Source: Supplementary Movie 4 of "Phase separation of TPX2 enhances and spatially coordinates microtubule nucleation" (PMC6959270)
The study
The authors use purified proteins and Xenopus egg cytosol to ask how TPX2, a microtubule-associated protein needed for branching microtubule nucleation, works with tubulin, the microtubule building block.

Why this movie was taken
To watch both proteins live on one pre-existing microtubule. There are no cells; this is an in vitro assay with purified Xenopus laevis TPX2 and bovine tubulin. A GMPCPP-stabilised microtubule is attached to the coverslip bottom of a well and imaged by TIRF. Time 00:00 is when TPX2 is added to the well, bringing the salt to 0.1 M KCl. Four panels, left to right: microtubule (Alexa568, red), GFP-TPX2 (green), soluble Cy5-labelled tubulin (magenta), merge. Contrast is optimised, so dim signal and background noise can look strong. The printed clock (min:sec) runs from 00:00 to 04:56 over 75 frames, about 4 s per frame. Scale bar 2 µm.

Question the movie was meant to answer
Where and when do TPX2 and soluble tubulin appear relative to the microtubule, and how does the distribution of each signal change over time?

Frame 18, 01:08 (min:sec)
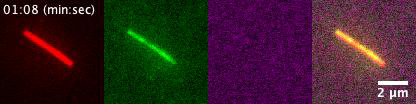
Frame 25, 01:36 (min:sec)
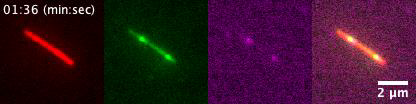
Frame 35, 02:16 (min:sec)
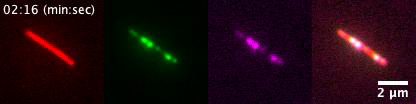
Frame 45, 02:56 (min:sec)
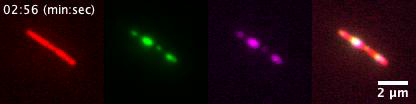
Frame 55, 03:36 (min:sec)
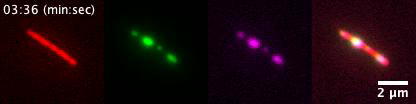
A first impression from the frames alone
A large TPX2 body appears within about 8 s and carries tubulin almost at once. Seen: GFP-TPX2 bulges beside the upper cluster at 02:08, and by 02:12 a second spot of similar brightness touches it, with strong Cy5-tubulin. The original clusters took tens of seconds to sharpen, and no neighbour dims to supply this one. Inference: a droplet formed in solution, probably already containing tubulin, was captured by the coated filament. That is a second route to the pattern besides breakup of the coat, and a different order of assembly from TPX2 first and tubulin later. Fast local growth, or entry of an attached droplet into the TIRF field from above, is possible.

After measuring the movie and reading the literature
A ready-made TPX2–tubulin droplet probably joins the microtubule
On one microtubule coated with TPX2, a single new blob as bright as the existing ones appeared within about 8 seconds, carried tubulin within one 4-second frame, took little from the rest of the filament and then merged with its neighbour, so it was probably a droplet caught from the liquid, although its approach was not seen.

Two things first. This is one event on one filament, and the body's approach was looked for and not seen. Capture from solution is therefore inferred.

The authors' account is that TPX2 coats the microtubule evenly, the coat breaks into beads, tubulin joins the beads, and neighbouring beads fuse. The two first clusters fit: the upper one rose over about 70 seconds relative to the tip coat.

The third large body does not fit well. Half a micrometre from the upper cluster, ordinary coat stayed unchanged through frames 26-32. GFP-TPX2 there doubled at frame 33, tripled by 34, then stopped. Cy5-tubulin was unchanged at 33 and at full strength at 34, with a tubulin-to-TPX2 ratio at least equal to that of the older clusters. Contrast appears to be reset each frame, so these are within-frame ratios. In a scan of all positions and times the GFP step was 1.75 against a largest value elsewhere of 0.83, and 0.47 for the upper cluster's own growth; in Cy5 it was 2.82 against 0.81. Losses elsewhere on the filament add up to at most about 15% of the gain, and no extra microtubule came with it. By frames 37-38 the bodies had merged.

A droplet made elsewhere and caught beside the cluster explains this best, at about 70%. The authors put the assay above the bulk phase boundary, the companion FRAP experiment in the same well set-up used 250 nM TPX2 against a boundary near 37 nM, and droplets settle on glass in a similar well. Slow FRAP argues indirectly against rapid local filling.

Some measurements pull the other way. TPX2 rose up to one frame before tubulin, which is the authors' order unless channel timing explains it. The lower end brightened slightly at the same frame. The Cy5 gain faded in part, from a peak of 1.19 to 0.82 against 0.63 before. A droplet attached above the field and dropping in would look the same.

The paper partly reports this: Fig. 2i marks the fusion but skips from 01:20 to 02:12, missing the arrival. A referee had asked for droplets contacting microtubules; the reply describes this movie as coat, bead, fuse. If capture is right, the featured fusion includes delivered material and is not purely coat breakup. Above the phase boundary that is unsurprising. Setru 2021, cited by a later paper, could not be read and may discuss it.

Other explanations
(a) A droplet already attached above the site, dropping into the TIRF field: about 13%. For: identical step, invisible beforehand. Against: halo/(A+B) did not rise before the event (0.176 at frame 32, 0.165 at 33, 0.146 at 34). Still delivery of a formed body.
(b) Very fast local growth from soluble protein: about 10%. For: GFP at B leads Cy5 by up to a frame, the authors' order; small simultaneous gain at the lower end. Against: flat for 7 frames then tripled in two; fastest growth of A was 0.47 against 1.75; slow FRAP.
(c) Beading or sliding of coat along the filament: about 4%. For: small falls at three positions. Against: they sum to at most about 15% of the gain.
(d) Display, focus, registration or compression artefact: about 2%. Against: gain confined mainly to one site and GFP ratio lasts to the end.
(e) A second coated microtubule fragment: about 1%. Against: no red increase.

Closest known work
Nearest: PMC6959270 (source, opened): marks this event's fusion in Fig. 2i, explains the bodies by beading, does not show the arrival.
PMC13308056 (opened, passages; 2026 preprint): TPX2 and BuGZ droplets and films on microtubule bundles above the bulk boundary, with prewetting; no single landing event in passages read.
PMC10284871 (opened, passages): TPX2 fragment co-condenses with tubulin on microtubules; repeats coat-then-bead and cites Setru 2021 (Nat. Phys., hydrodynamic instability).
PMC10367440 (opened, passages): MAP65 droplets fall to glass and grow asters; not onto a coated filament.
PMC9106579 (abstract only): droplet-filament adhesion.
Setru 2021 was not found by my searches and is unread; it is the likeliest place for droplet arrivals to have been discussed.
Left as new: one measured case of abrupt, tubulin-bearing delivery onto a TPX2 coat, and that Fig. 2i's featured fusion is that body merging.

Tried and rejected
Raw brightness over time: rejected because frames appear to be rescaled. Search for an approaching body: nothing distinct in frames 30-39; one weak off-filament blob (z 3.6 at frame 29, present from 27) lies by the other half of the filament and is gone by 30. Halo as proof of descent: only scales with the cluster. GFP leading Cy5 as proof of TPX2-first: channel order unknown. Movies 1 and 3 as replicates: no attached microtubule. My earlier statement that only one site changes was too strong: a small gain at the lower end coincides with it.

